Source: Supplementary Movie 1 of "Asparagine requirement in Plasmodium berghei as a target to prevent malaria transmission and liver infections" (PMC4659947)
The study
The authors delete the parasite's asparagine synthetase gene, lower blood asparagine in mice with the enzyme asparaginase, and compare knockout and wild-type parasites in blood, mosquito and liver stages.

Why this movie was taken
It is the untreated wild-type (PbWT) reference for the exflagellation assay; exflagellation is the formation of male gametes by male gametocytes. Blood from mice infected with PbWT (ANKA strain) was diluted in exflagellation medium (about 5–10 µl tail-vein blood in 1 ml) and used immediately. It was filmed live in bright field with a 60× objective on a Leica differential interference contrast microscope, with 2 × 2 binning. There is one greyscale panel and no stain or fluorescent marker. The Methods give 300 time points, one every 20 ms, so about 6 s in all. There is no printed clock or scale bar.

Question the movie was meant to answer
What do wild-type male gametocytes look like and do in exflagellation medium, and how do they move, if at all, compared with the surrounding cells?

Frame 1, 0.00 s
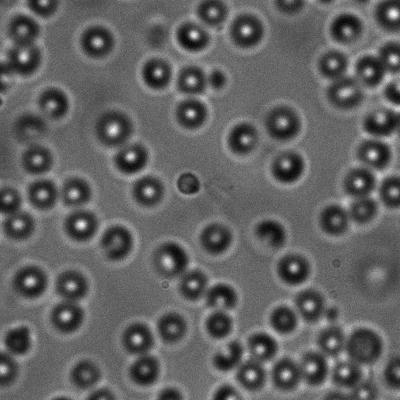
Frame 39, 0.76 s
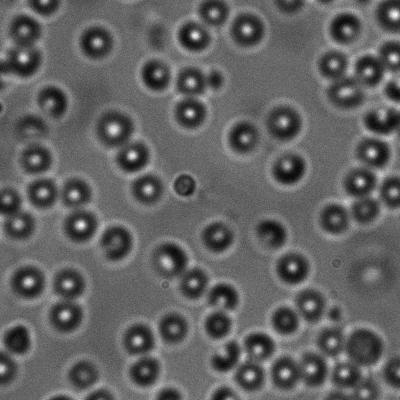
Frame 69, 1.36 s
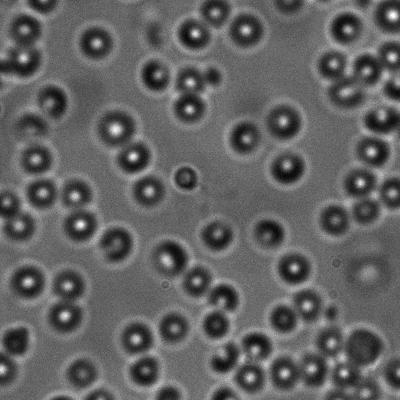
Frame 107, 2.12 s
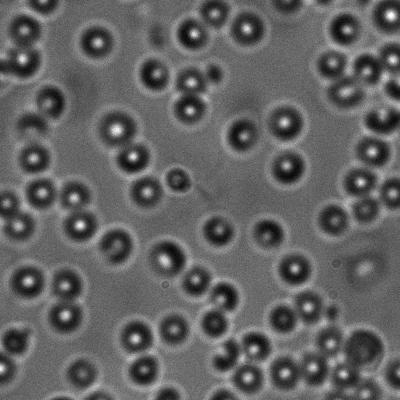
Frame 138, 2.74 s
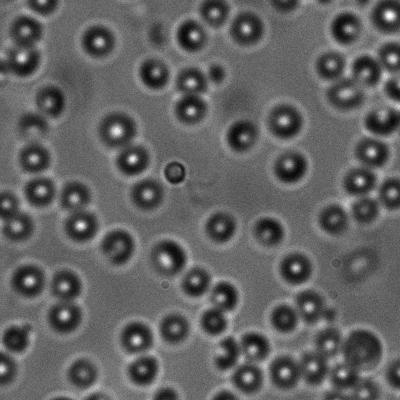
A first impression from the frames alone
The parasite and a red cell beyond its gamete tips travel together at nearly tether-like spacing, with opposed jerks. Frames: the parasite moves about 1.7 and this red cell about 1.3 parasite widths in roughly the same direction, while most nearby red cells move far less. By my approximate reading, their centre spacing starts near 2.7 parasite widths, rises to about 3.2 by 4.4-4.9 s and falls to about 2.9 by the end. It shortens when the body recoils (e.g. 3.40 s) and lengthens again afterwards. The strand reaches close to the red cell's edge at 3.06, 3.24 and 5.28 s. Inference: a gamete tip may hold the red cell intermittently, so that the bundle acts as an active tether and spacing saturates near the strand's length. This would be an early step of exflagellation-centre formation made by flagella rather than by the body. Established: exflagellating Plasmodium males can adhere to red cells. Alternatives are flow drawn between the two cells, or a loosely settled red cell caught in the same bulk drift. Drift alone does not predict opposed jerks.

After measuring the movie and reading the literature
Malaria parasite and red cell jerk oppositely
In one movie, a male malaria parasite releasing its whip-like gametes and the one free red cell beyond the gamete tips (1 of 52 cells tested) drift the same way and jerk toward and away from each other, but stirred fluid could explain this about as well as a gamete holding the red cell.

What cannot be tested comes first: no file here can show whether a gamete grips the red cell. Two weaker tests were possible. The strand-contact test showed no effect, and the opposed motion did not repeat beside the strands in movie 2 (0 of 3 cells). This is one parasite and one red cell in one movie.

An exflagellating Plasmodium male is a small body with gametes beating while still attached. Red cells are known to stick to such males and build exflagellation centres (PMC4835847). The question is whether a gamete is already pulling a red cell three parasite widths away.

The observation holds. After subtracting the motion of 51 settled cells, the parasite moved 36 px and the red cell 26 px, roughly up-left; the most mobile control moved 12 px. Their spacing grew from 60 to about 72 px by 2.4 s, then fluctuated. Their fast movements are opposed: r = -0.42, against a most negative time-shifted value of -0.25. Of 52 cells, this is the only one opposed beyond time shifts. Coupling is absent in one of six windows and explains 17% of the red cell's jerks. At 3.40 s body and red cell approach each other and then separate. Jitter would move both the same way.

The shared drift has a plain partner: a floating red cell with no visible strand went equally far at nearly the same heading, although its moment-to-moment speed matches only loosely. The travelling red cell looks focused like settled cells that stay put, so something freed it; stirring or a grip would both do.

Opposed jerks do not select a tether. A swimmer pushes fluid one way with its body and the other way with its flagella. In movie 2, 4 of 9 cells within 80 px beside or behind the body move in phase with it, with no visible link and not through jitter, so coupling at this distance is possible without a strand; two of these cells move together. Against flow, strand-side cells there are not significantly opposed, and 0 of 4 near lateral or rear cells in the main movie are in phase. Against a grip, a gap is visible at frames 172-178 while the red cell moves off, and it is pushed as readily as pulled.

I judge flow plus bulk drift (46%) and intermittent grip (41%) nearly equal. The source paper counts exflagellation centres but shows no such motion in the passages and figures examined, and no paper found measures it. Beads beside the tips should copy the jerks under flow; red cells stripped of sialic acid should lose them under grip.

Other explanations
1. Intermittent hold by a gamete tip, an active tether (about 41%). For: 1 of 52 in-focus cells travels so far, and it is the one the strands reach; halo contact recurs; mutual approach at 3.40 s; spacing plateaus; opposed sign absent from 3 strand-side cells in movie 2; red-cell adhesion to exflagellating males is established. Against: visible gap at frames 172-178 (tip may be out of focus); coupling -0.22 to -0.34 with much visible strand and -0.26 to -0.31 with little; floaters share the heading; the red cell is pushed away as readily as pulled, which a passive tether would not do, though an attached beating flagellum could.
2. Mechanical poking without binding (about 8%). For: tips touch the halo. Against: gives no pull toward the parasite as at 3.40 s.
3. Bulk drift alone (about 4%). Fits the heading, not the opposed sign.
4. Tracking or jitter artefact (about 1%). Jitter is common-mode and gives positive correlation, as in movie 4; removing common motion leaves r -0.41; swings are visible by eye.

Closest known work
Nearest opened: PMC4835847 (passages). It says red cells adhere to males undergoing gametogenesis, sialic-acid dependently, to form exflagellation centres (citing Templeton 1998, not found in the open collection), readily interact with free microgametes, and could in theory aid swimming. Same: red-cell and male-gamete interaction. Left as new: opposed, frame-by-frame motion of one red cell and a still-undivided exflagellating body, cause unknown.
PMC4150949 (passages opened): P. berghei male gametes, vigorous beating in exflagellation; no red-cell coupling in the passages read; its reference list names Eksi 2006 on Pfs230 and red-cell binding.
PMC13196769 (summary in search only): gametes lacking Pfs230 cannot bind red cells; no kinematics in the summary.
PMC2944832 (title and abstract opening only): PF16 and male-gamete flagella; no red-cell coupling in the opening.
No paper found measuring the coupled motion.

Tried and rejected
Strand-contact test by dark signal in rings around the red cell: no dependence, but the strand is at the contrast limit; a first version on an off-centre ring was discarded.
Movie 4 in-focus red cell in phase at r 0.55: rejected as evidence of flow, because distant in-focus objects correlate with one another at 0.35-0.51.
The same jitter check on movie 2 passed: parasite-far mean 0.03, near-far mean 0.11.
30-frame block correlation, parasite with red cell: 0.27, n = 10, uninformative.
In-phase flow pattern around the main-movie parasite: 0 of 4 near lateral or rear cells beyond shifts.

